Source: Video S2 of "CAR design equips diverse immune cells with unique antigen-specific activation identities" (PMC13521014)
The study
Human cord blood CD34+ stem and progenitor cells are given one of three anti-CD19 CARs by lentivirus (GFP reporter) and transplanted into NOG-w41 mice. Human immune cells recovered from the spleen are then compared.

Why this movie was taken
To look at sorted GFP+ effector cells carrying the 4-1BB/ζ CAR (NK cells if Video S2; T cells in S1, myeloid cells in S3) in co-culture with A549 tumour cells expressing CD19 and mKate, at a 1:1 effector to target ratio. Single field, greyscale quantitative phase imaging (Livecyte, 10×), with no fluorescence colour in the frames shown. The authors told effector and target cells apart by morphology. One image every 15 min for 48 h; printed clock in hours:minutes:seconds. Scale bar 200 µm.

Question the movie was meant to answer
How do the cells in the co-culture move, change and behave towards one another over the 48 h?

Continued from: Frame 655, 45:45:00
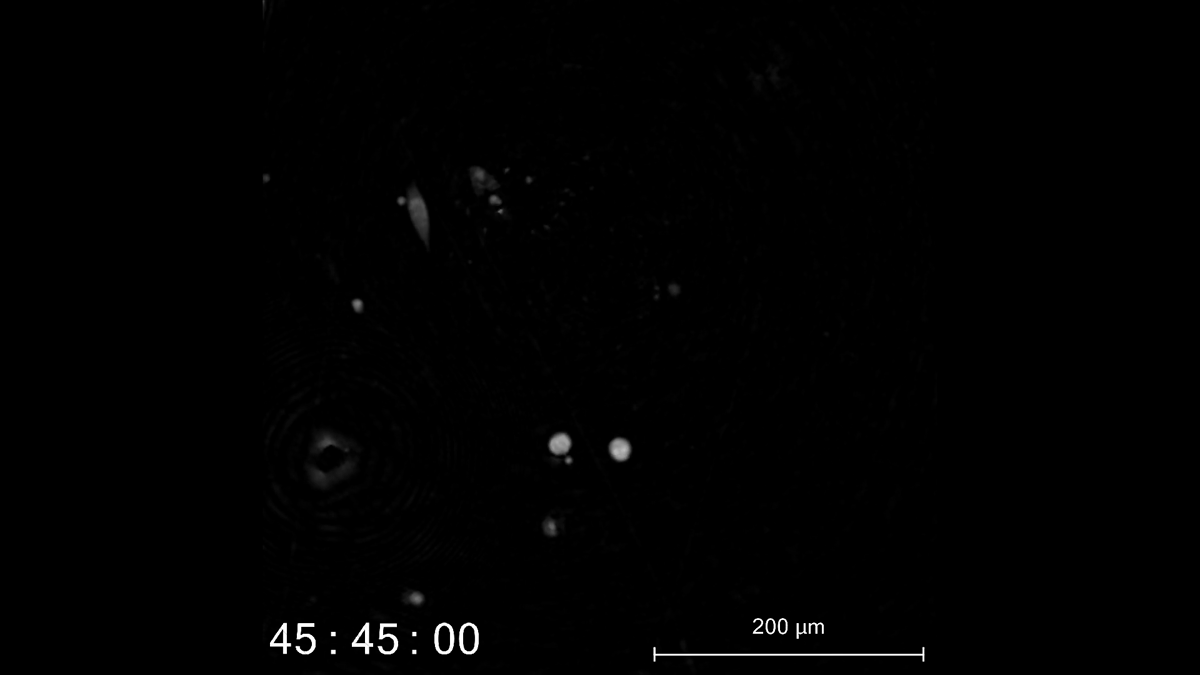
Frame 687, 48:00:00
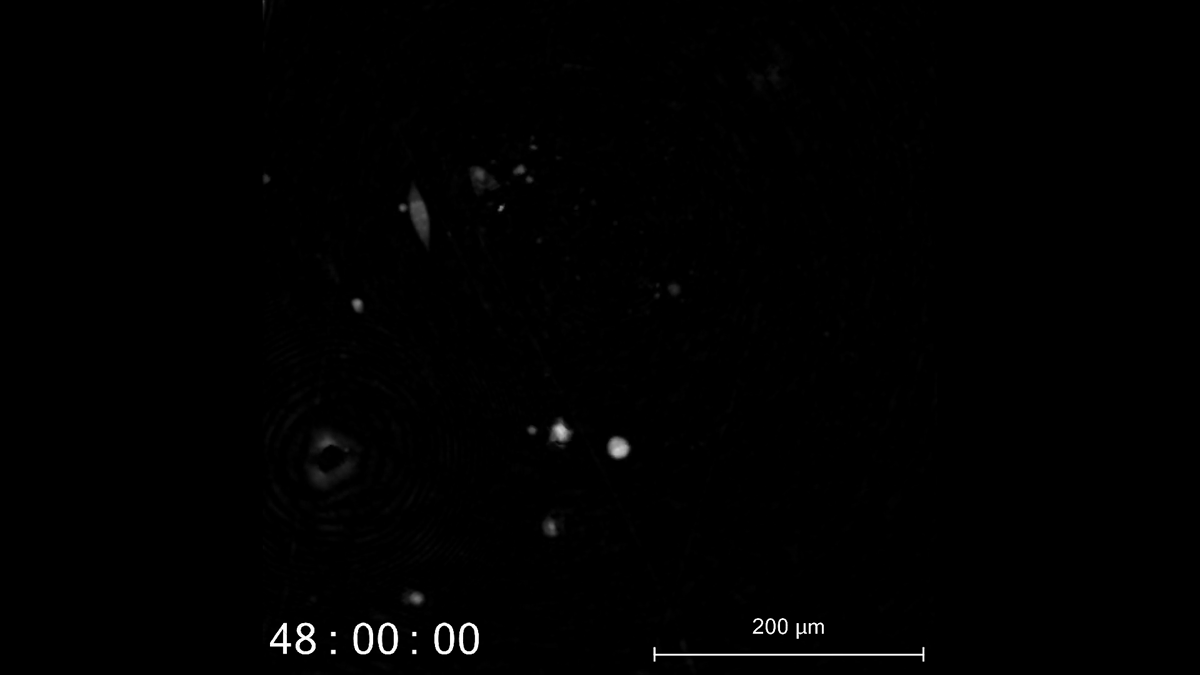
The left-hand A549 cell of the lower pair has probably entered apoptosis, about ten hours after first rounding fully. Both cells of the pair grew knobs at 46:00–46:15 and recovered; the left cell was still fairly smooth at 47:15. By 47:30 it was covered in knobs, and by 48:00 it is a smaller, star-shaped body with a very dense core. Actomyosin blebbing followed by condensation fits caspase-driven death, and it has kept most of its phase signal, which argues against lysis so far. Earlier knobby states reversed, though none threw out so many projections, and the movie ends before death is certain. The tethered body was still below the cell at 47:45. By 48:00 that place is empty, and a body of the same size and phase signal lies about 20 µm away on the side opposite the partner, so the tethered body has probably let go. A hit delivered during that long contact is possible, but phase cannot prove the body an effector or show a hit.

The partner is again a smooth sphere. The upper effector slid about 5 µm along its target, which is still spread and unblebbed after two days. The irregular effector crawled around the granular cell's side and left again, still motile.

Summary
In this co-culture, small motile effectors search for spread, CD19-bearing A549 cells, where CAR binding could trigger adhesion and granule release. One effector reached the upper A549 cell by 01:15 and a second, smaller one joined by 07:45. The target contracted but re-spread by 16:15. The first effector, by then irregular, came and went before leaving by 22:15, and stayed within about 30 µm of one spot near the granular cell from 22:45. The second, rounder one remained on or beside the target to 48:00, crossing it from one flank to the other (29:45–33:00), and the target never visibly blebbed. The unspread round cell blebbed from 10:30–11:00 and lost most of its phase signal by 22:15, probably apoptosis with secondary necrosis. The lower A549 pair was spread and bridged at 16:15. All three spread A549 cells then thickened between about 22:00 and 36:00. From 26:00 the lower two cycled between contraction, knobs and recovery, and they were compact by 31:00. The partner has been nearly spherical since 36:00. The left cell carried a small body, probably an effector, for most of the movie. It first rounded fully at 37:00–37:15, then became knobby at 47:30 and star-shaped with a dense core by 48:00, probably apoptotic, as the body let go.

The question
The movie answers this partly. It shows movement and shape change clearly: an effector approaches a tumour cell (00:00–01:15), two hold it (07:45, 18:15–22:00), and one scans across it (29:45–33:00) and then keeps loose contact (38:00, 48:00). Effectors differ, with one staying, one leaving and then confined to a small area, and one parked almost throughout. The A549 cells spread, contract, recover and, in the lower pair, round for hours. Killing is not established: the upper target survived the best-documented contact, the round cell died with no visible effector, and the left lower cell probably died with a body attached that matches the rounder effector in size and phase signal. Its partner went through the same knobby bouts with nothing attached. One sparse field without fluorescence, a death marker or a control cannot tie injury to the CAR or identify the effector type.

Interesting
1. The upper A549 cell survived nearly two days of on-and-off contact, held by two effectors in overlapping turns. Low surface CD19, weak signalling, exhausted effectors or target resistance could explain this. The survival is clear, but I am unsure of the cause. Compare CD19-negative targets and CAR-negative effectors, with calcium and caspase reporters and CD19 staining.

2. The lower pair reversed many knobby or rounded states, and only the cell with the attached body then probably died. Sublethal T-cell hits can be repaired, or add up to death, in other tumour cells (PMC8410835), but mitotic arrest or poor attachment would also fit. I am confident of the reversals but much less of damage. Image a histone marker, a caspase reporter and membrane-repair probes, with A549 cells cultured alone under the same conditions.

3. None of the three well-followed A549 cells divided in 48 h, and all three thickened over the same hours while the parked effector and granular cell did not change. A shared influence, such as effector cytokines, spent medium or low density, is more likely than separate hits. In another movie of this study a presumed A549 cell rounded and divided within about an hour and a half, so imaging in this format does not always block division. Confidence is low with three cells. Use a cell-cycle reporter, effector-conditioned medium and cytokine blockade across many fields.

